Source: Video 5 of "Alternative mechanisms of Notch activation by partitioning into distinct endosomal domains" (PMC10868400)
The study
The authors use cultured Drosophila cells to ask where the receptor Notch sits on the endosome membrane and how this relates to ligand-independent Notch signalling. They perturb Notch regulators and the ESCRT machinery, which moves cargo into vesicles inside the endosome.

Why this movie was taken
It is one of a set of live movies comparing control and perturbed cells. These S2R+ cells express VPS4EQ, a dominant-negative (E228Q) human VPS4; VPS4 is normally needed to disassemble ESCRT-III. Green is transfected Notch tagged with EGFP. Red is human caveolin-1 tagged with mRFP (Cav1-mRFP), used to mark cholesterol-rich, raft-like membrane. A far-red endosome marker (SNAP-2xFYVE) was also imaged, but no blue is evident in the first and last frames. Single panel, spinning disc confocal, average projection of three planes 0.34 µm apart. One frame every 10 s for 10 min at 25°C; printed clock in min:s. Scale bar 2 µm.

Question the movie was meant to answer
How are Notch and Cav1 positioned relative to each other on the endosomal limiting membrane, and does this change over time when VPS4 function is blocked?

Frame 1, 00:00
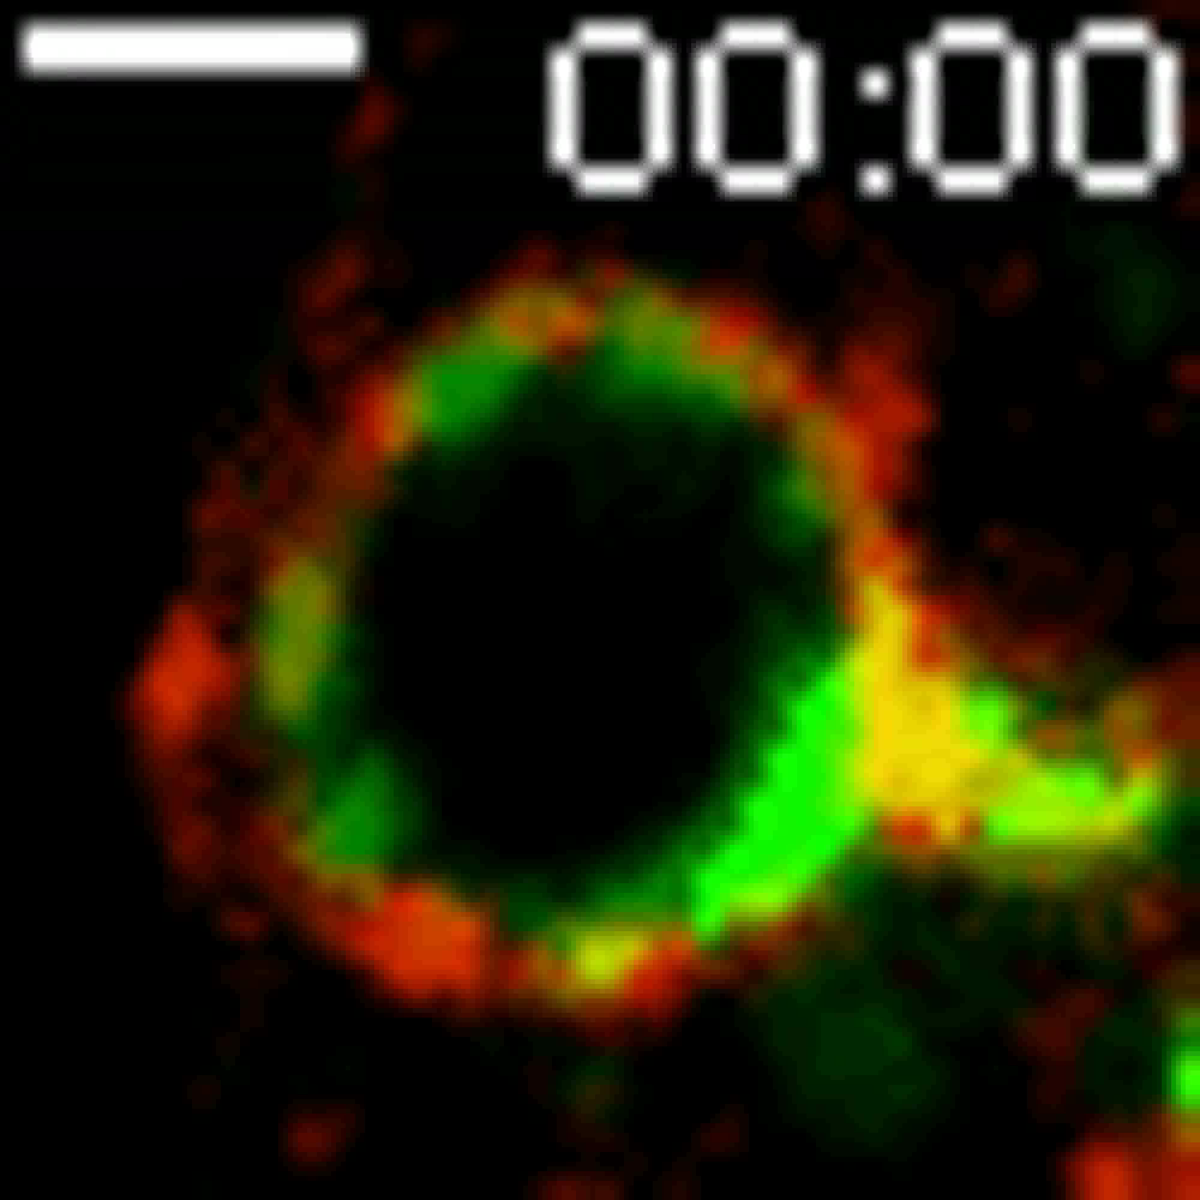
This is a single enlarged endosome, about 3.5 µm across, in a Drosophila S2R+ cell whose ESCRT machinery is blocked at its last step. Notch, a transmembrane receptor, reaches endosomes by endocytosis. Normally ESCRT complexes gather ubiquitinated cargo such as Notch, and ESCRT-III buds it into intralumenal vesicles for degradation. VPS4, an ATPase, disassembles and recycles ESCRT-III, so VPS4EQ should stall sorting and hold Notch on the limiting membrane, from which ligand-independent signalling can start; fly cells depleted of vps4 do keep Notch there (PMC8908686). The movie asks whether Notch there shares or avoids the raft-like membrane marked by Cav1, and whether that arrangement shifts over time.

At the start, the limiting membrane is already patchy. Notch is concentrated in one long, intense domain with little Cav1, with weaker patches elsewhere along the rim, while Cav1 runs around much of the perimeter and has its own Notch-poor patches. The two overlap most strongly where the long Notch domain meets an adjoining Notch- and Cav1-positive structure, probably a docked endosome or tubule; unresolved membranes could account for some of that overlap. The lumen is almost empty of both markers. That is consistent with blocked internalisation, but the missing Notch alone is weak evidence, because EGFP loses fluorescence in acid (pKa 5.9). The missing Cav1 says more, because mRFP tolerates acid (pKa 4.5; PMC4207750). Cav1 lies slightly outside Notch on all sides, which a sideways channel shift would not give, so part of it may sit on closely apposed membranes.

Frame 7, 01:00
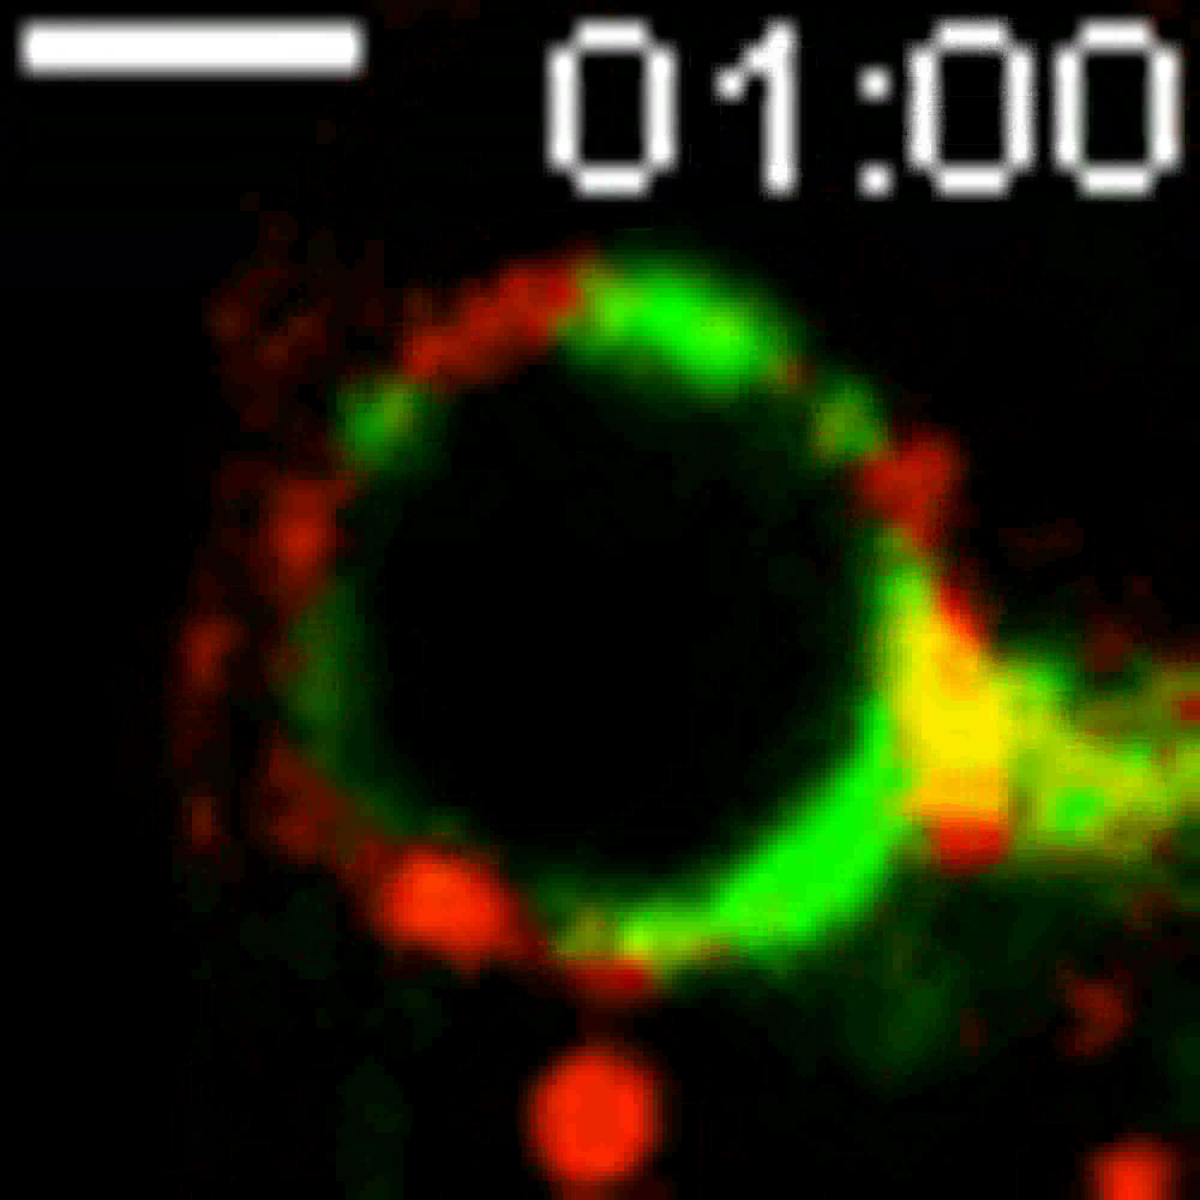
Notch and Cav1 are becoming more clearly separated on the rim far from the docked structure. There, weak and partly mixed signals resolve over about 30 s into a bright Notch domain directly beside a Cav1-rich, Notch-poor patch, and this pairing then lasts to 01:00. Small Notch patches probably diffused along the membrane and merged, though a domain sliding into the imaged planes would look similar. Rotation of the whole endosome in the plane is unlikely, because the long Notch domain, the overlap at the junction and the main Cav1 patch keep their relative positions.

Freely diffusing proteins would be expected to even out quickly over such a small membrane, so something probably confines them, perhaps lipid phase preference or stalled ESCRT-III assemblies. The lumen gains no visible Notch.

Along one flank, an outer Cav1 strip has stayed about 0.7 µm outside the Notch-bearing rim since the start, which points to a neighbouring membrane there. A Cav1-positive, Notch-poor vesicle comes and goes nearby, with no visible fusion.

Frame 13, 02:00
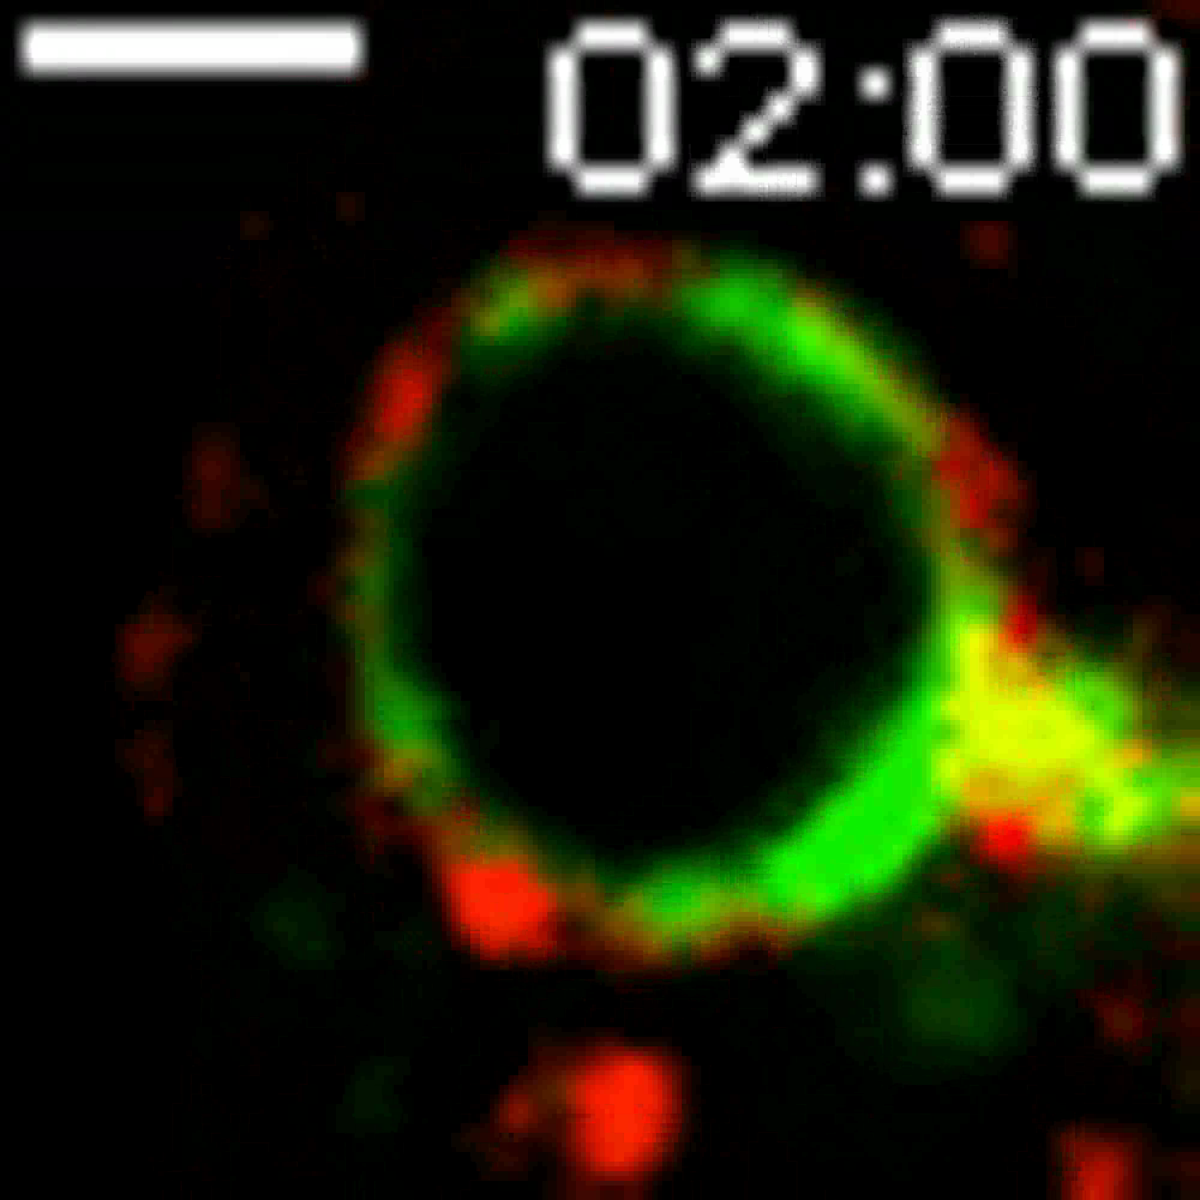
The small Notch domain proves mobile and impermanent, while the larger domains hold their places. It slides roughly 0.7 µm along the rim toward the docked structure, becoming most compact at 01:40 just short of a Cav1-rich patch that barely moves. It then spreads over the next 20 s into an arc more than twice as long and dimmer at its peak, with some Cav1 signal along its outer edge. The separation seen by 01:00 was therefore a passing state rather than a steady trend. A second, weaker Notch patch farther round the rim moves the same way, following the first, so this part of the membrane may be drifting as a sheet rather than one domain travelling alone. Small domains probably drift, merge and disperse within a fluid membrane; movement through the imaged planes could contribute.

The long Notch domain and main Cav1 patch keep their positions, again arguing against in-plane rotation and suggesting stronger confinement or anchoring there. Notch also becomes more continuous along the opposite flank, through redistribution or a change in the membrane sampled, while the lumen remains nearly empty of it.

The outer Cav1 strip stays put in the cell as the endosome shifts away from it, strengthening the case that it belongs to a separate membrane.

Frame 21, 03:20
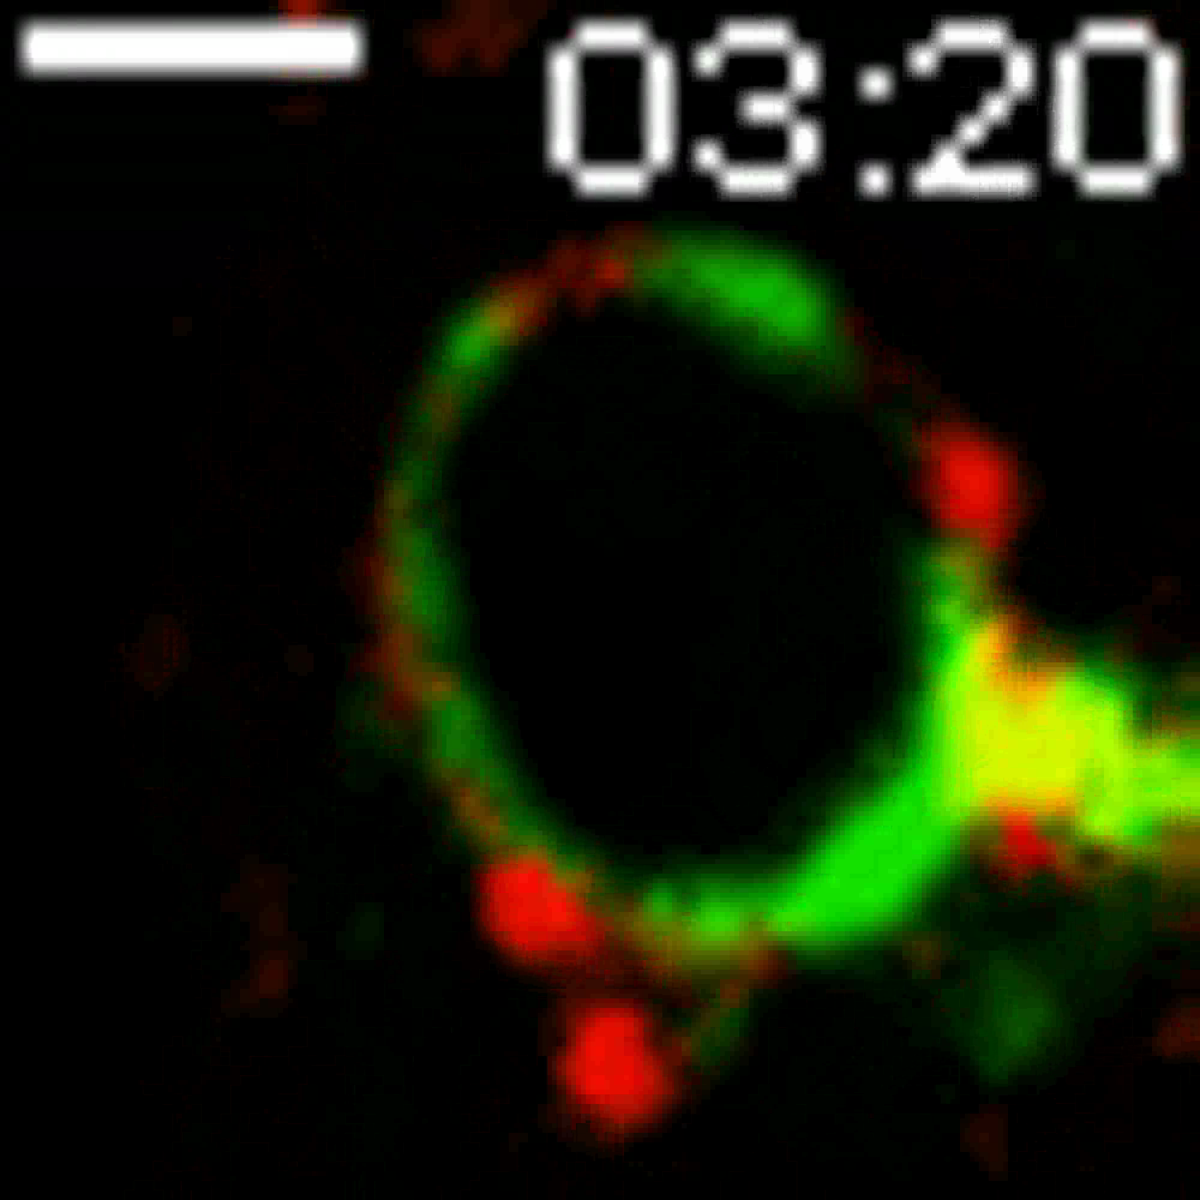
The small Notch domain breaks up while Notch patches on this side keep drifting toward the docked structure. From about 02:20 its leading part slides on, reaching the membrane beside the junction by 02:30 to 02:40 and merging with the docked structure's Notch by about 03:10. The second Notch patch follows and is compact by 02:50; it becomes the new small Notch domain, moving about 0.8 µm the same way by 03:20. Cav1 occupies the stretch that opens between the two. By 03:20 that stretch is faint for both, and Cav1 is concentrated in a rounded spot near the junction, either a coalesced domain or an attached vesicle. Notch and Cav1 patches therefore travel in turn while staying largely apart, which suggests flow of a fluid membrane carrying distinct regions; a slow roll that brings new membrane into the imaged planes would look similar.

The endosome also narrows into an egg shape, perhaps through lower membrane tension or outside forces; tilting could contribute. The long Notch domain stays in place and the lumen remains almost free of Notch.

A Cav1 vesicle, dim around 02:40, is bright again and nearer the main Cav1 patch. A faint Notch-positive strand now extends from the rim beside it, possibly a tubule, but neither fusion nor budding is visible.

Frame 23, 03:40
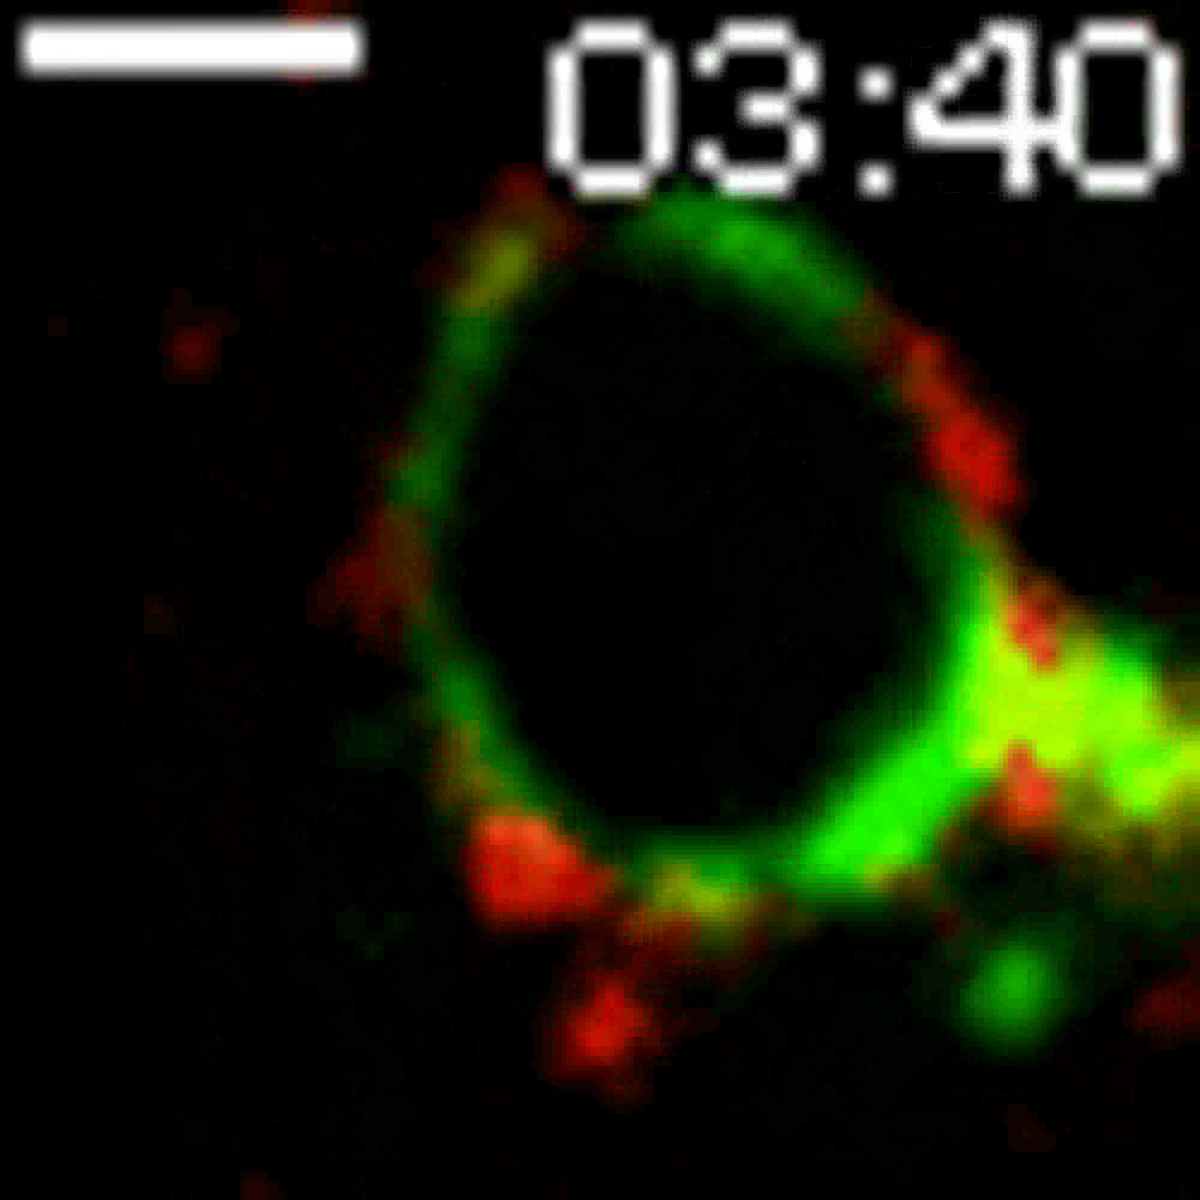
The Cav1 concentration near the junction spreads back along the limiting membrane, changing over about 20 s from a rounded spot into a strip that reaches the edge of the small Notch domain. This favours a deformable membrane domain over the attached vesicle suggested at 03:20, although a vesicle flattening against the rim or moving through focus remains possible. The small Notch domain lengthens and dims a little, yet its border with Cav1 stays fairly sharp, so the two regions change shape without mixing broadly.

Segregation is still incomplete: Notch and Cav1 overlap in a small patch at the narrowing far end and beside the long Notch domain, which itself stays put. At the docked structure, Cav1 looks more confined to flanking spots as the overlap becomes more Notch-dominated.

The faint Notch strand disappears without visible budding. A separate Notch-positive, Cav1-poor vesicle sharpens near the long domain, probably moving into focus. The lumen remains almost free of Notch.

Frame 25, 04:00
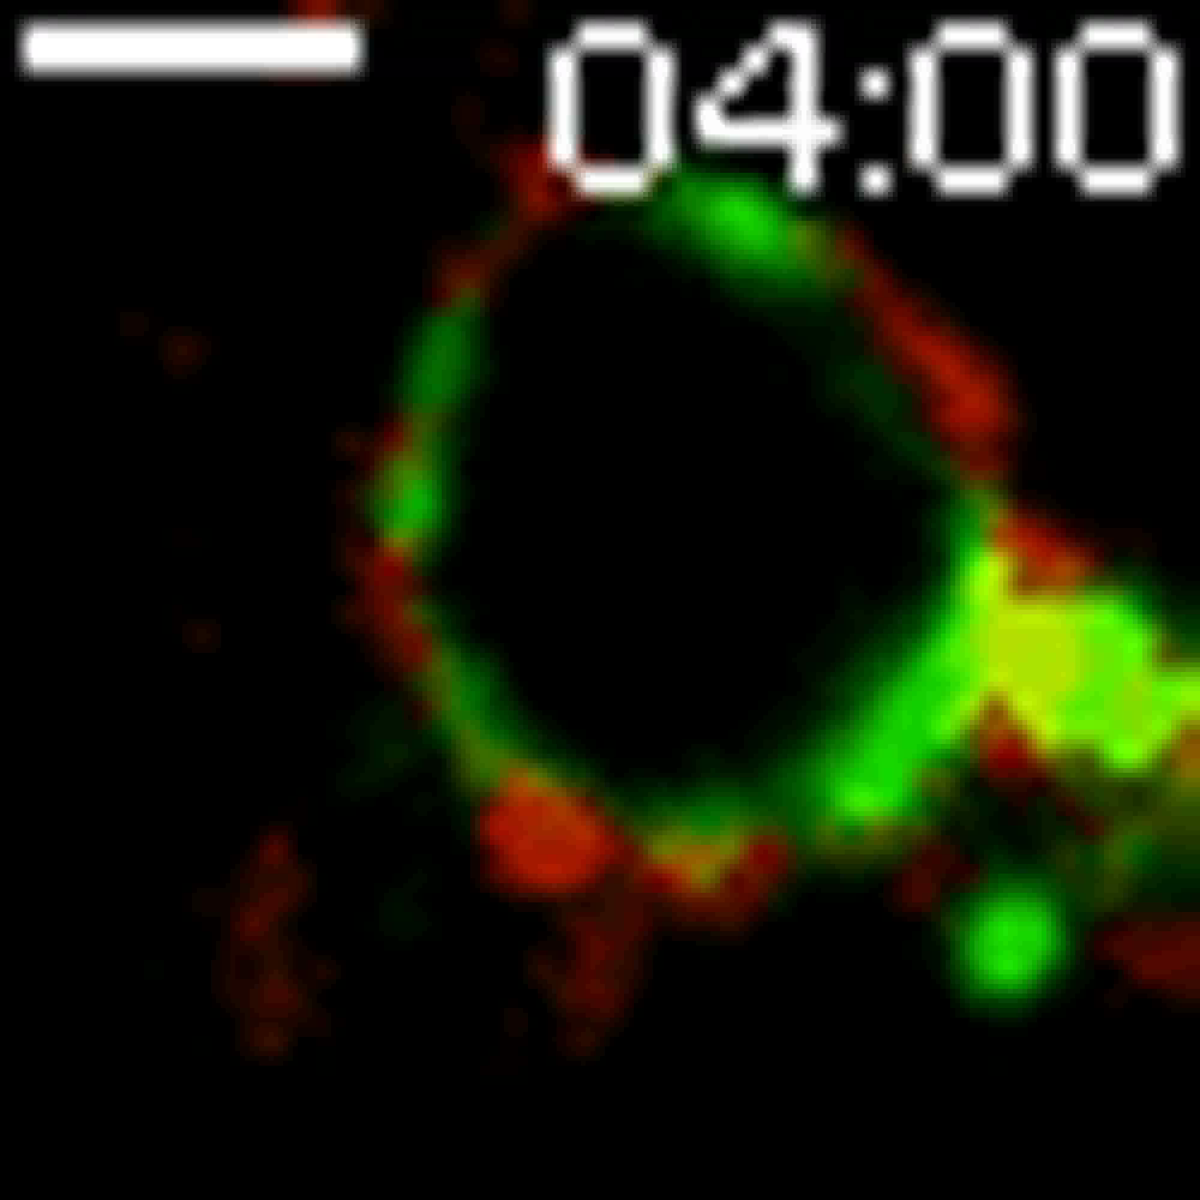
Notch and Cav1 sort into finer alternating patches along the limiting membrane. On the flank opposite the small Notch domain, a nearly continuous Notch arc breaks into short stretches separated by Cav1, and the overlap at the far end becomes mainly Cav1. Some of that Cav1 may lie on closely apposed membrane, because a strip just outside the rim now sits against it.

The small Notch domain brightens and its junction-side end draws back slightly as the Cav1 strip lengthens beside it, with only faint Notch along the strip's inner edge; the printed clock now hides part of its other end. This reciprocal change fits two membrane regions exchanging area while staying distinct, although membrane moving through focus could contribute.

The docked structure stays Notch-dominated: its core still carries some Cav1, but no more than at 03:40, and its flanking Cav1 spots dim. The decline in Cav1 overlap there is therefore continuing. The long Notch domain dims slightly but, like the main Cav1 patch, persists. The nearby Notch vesicle brightens without visible fusion, and the lumen still shows no Notch accumulation, consistent with stalled internalisation.

